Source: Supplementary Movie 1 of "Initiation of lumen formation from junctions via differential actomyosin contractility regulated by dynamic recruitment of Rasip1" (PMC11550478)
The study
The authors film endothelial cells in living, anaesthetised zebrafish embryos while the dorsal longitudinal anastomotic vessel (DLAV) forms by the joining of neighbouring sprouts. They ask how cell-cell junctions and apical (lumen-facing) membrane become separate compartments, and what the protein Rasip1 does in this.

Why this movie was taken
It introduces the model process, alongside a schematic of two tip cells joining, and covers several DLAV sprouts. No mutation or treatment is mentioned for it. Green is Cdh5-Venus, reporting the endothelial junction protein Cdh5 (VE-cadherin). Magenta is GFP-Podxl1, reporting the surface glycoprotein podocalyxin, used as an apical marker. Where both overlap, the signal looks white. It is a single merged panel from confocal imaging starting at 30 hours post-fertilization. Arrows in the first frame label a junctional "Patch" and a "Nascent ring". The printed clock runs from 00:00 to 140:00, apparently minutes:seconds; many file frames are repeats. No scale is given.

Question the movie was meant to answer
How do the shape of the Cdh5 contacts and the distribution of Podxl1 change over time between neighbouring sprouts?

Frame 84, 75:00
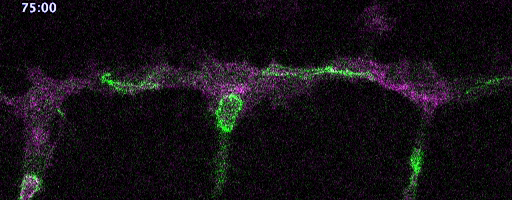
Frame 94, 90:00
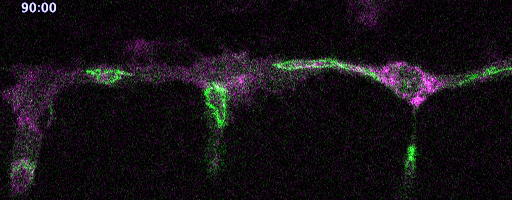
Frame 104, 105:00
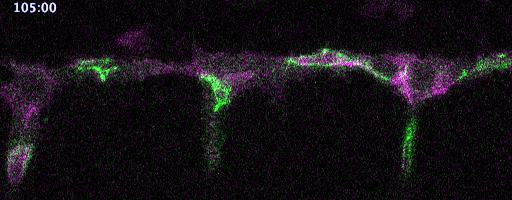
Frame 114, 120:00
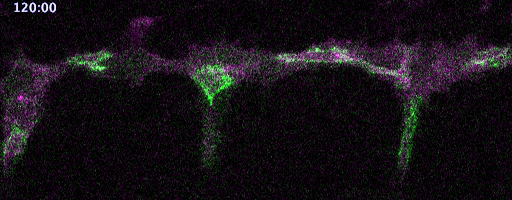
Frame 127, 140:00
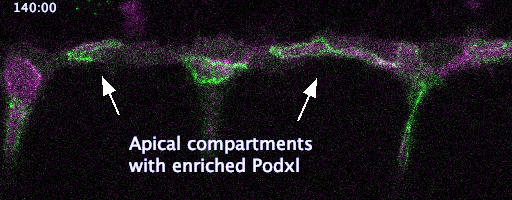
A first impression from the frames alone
The tip cell's concentrated Podxl1 store disperses at division, and both contacts flanking that cell then gain Podxl1. Seen: until about 80:00 the tip cell holds a concentrated Podxl1 band. At 90-100:00 Podxl1 surrounds the rounded cell and then each daughter, and by 110-120:00 it is spread diffusely. Over the same period the longer ring becomes Podxl1-filled (105-120:00), its former tail acquires Podxl1 between two strands, and the contact beyond the daughters goes from a thin Cdh5 line to a Podxl1-filled rim. The shorter contact, which does not touch the dividing cell, stays modest. Established: Golgi and recycling compartments reorganise in mitosis and reassemble afterwards. Inference: division may release stored apical protein and synchronise apical enrichment at both neighbouring contacts. This is one division with no replicate, and simple age or better focus could give the same order of events.

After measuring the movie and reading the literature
Podocalyxin at vessel contacts after one cell division
After one vessel-tip cell divided, the two cell contacts beside it gained a lumen-surface protein more strongly than two other contacts in the same film, but those two also gained some and nothing shows that the division caused or supplied the gain.

The test that would decide this cannot be run here: there is one division, in one embryo, with no way to trace where the podocalyxin came from. So cause stays open.

Blood vessels in the fish trunk join when neighbouring sprouts meet and open small pockets between their cells. Podocalyxin lines those pockets. The first reader proposed that a tip cell, by dividing, sheds a store of podocalyxin which then fills the contacts on both sides of it.

The division is real: the third tip cell rounds at 85-95 min and has two daughters at 100 min. A change at its neighbours is real in the displayed pixels. From before mitosis to 105-120 min, Podxl1/Cdh5 goes from 0.69 to 1.00 at the longer ring and from 0.34 to 0.74 at the right contact, and the right one reaches 0.97 later. Two contacts that do not lie beside the dividing cell go from 0.52 to 0.56 and 0.54 to 0.60. Tracked flank correction and three thresholds leave that contrast in place.

Other measurements speak against a special role for division. Measured against nearby vessel, all four contacts gain podocalyxin by the end, including the two not beside the cell. The bright band in the dividing cell had weakened by 30 min, long before mitosis, and the non-dividing central tip cell loses its band too. During mitosis podocalyxin becomes more concentrated, but so does the Cdh5 channel, as expected when a flat cell becomes compact. The longer ring was bright at the start, so it regains signal. The two adjoining contacts do not rise together, and a cruder fixed-window test found a smaller, passing gain.

There is also a technical break. Between 85 and 90 min an unattached contact shifts and a magenta blob appears elsewhere, so focus or position probably changed. The right contact's first jump falls exactly there. The rise after 100 min is safer.

The simplest account is normal pocket maturation. The same laboratory reports that GFP-Podxl1 starts largely outside apical regions and moves into rings as pockets widen (PMC11564304), and the source paper shows it in Figs 1F, S1E and 9. Mutant Movie 4 shows two accumulations fading with no division seen, a weak control. Mechanical help is plausible, since DLAV divisions deform nearby junctions (PMC4610218). In MDCK cells podocalyxin goes to the new daughter contact instead (PMC4822036).

What remains is a modest lead: a stronger gain at two of two adjoining contacts after one division. Comparing dividing and non-dividing tip cells at matched age would test it.

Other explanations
1. Division supplies or redistributes Podxl1 to the adjoining contacts. For: timing; larger Podxl1/Cdh5 rise at 2 of 2 adjoining than at 2 of 2 other contacts. Against: 1 division, no tracer; all 4 contacts rise relative to nearby vessel; different timing at the two; band faded before mitosis. About 0.10.

2. Mechanical: rounding and respreading reshape or open the adjoining pockets, which then fill. For: longer-ring left end moves about 15 px at 90 min and the longer-ring mask widens from 1001 to 1377 px at 100-105; DLAV divisions are known to deform nearby junctions, with lumens re-expanding afterwards (PMC4610218). Against: the unattached short contact also shifts at 90, so a field shift could explain the movement. About 0.25 as a contributor; compatible with the main explanation.

3. Projection overlap, focus or display alone. For: 85-90 field change, raised flanks, disagreement between two flank tests. Against: rise after 100 without a similar break, robust to tracked flank correction. About 0.12.

4. GFP/Venus crosstalk. Tested in the source with Myl9a-GFP, little seen; at the longer ring R rises while G falls after 100 min. About 0.03.

Probabilities overlap because several can act together.

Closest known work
PMC11564304 (passages opened), nearest: same vessel, reporter and stage; GFP-Podxl1 first outside expected apical regions, then relocates into tip-tip and tip-stalk rings as pockets expand. Left as new: only a possible association with one division.

PMC4610218 (opened): mitosis of T-shaped DLAV cells with three rings; nearby junctions deform and lumens expand again after mitosis. Differs: ZO1, membrane and cytoplasm followed, no Podxl in the passages returned.

PMC4822036 (passages opened): MDCK cells; podocalyxin on membrane and vesicles at metaphase, internalised in telophase, then delivered to the daughter-daughter bridge 1-10 h later. Differs: epithelial, and the target is the new daughter contact, not older contacts outside.

PMC8380458 (passages opened): EGFP-Podxl in rasip1 mutants, and division counted; no link made in the passages read.

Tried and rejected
First submission said that the central ring does not rise. That was wrong: the a check window clipped the ring as it moved up (mask 419 px at 135 min). Redone with a tracked window it rises modestly. The first submission also called the longer ring's gain 'passing' from a fixed window; with tracked flanks it is larger and lasts to 135 min, so both are given. The first kymograph window clipped the right-hand vessel and was replaced. Text-bearing frames (0, 45, 140 min) were left out. The tip-cell mask failed at 30 min and the right contact was below threshold at 30-60 min; not used. Window edges were set by eye. Summed intensity was not used as a protein budget, because total vessel R also rises (757k to 960k). Only Movies 1 and 4 are described as carrying GFP-Podxl1, so others were not opened.

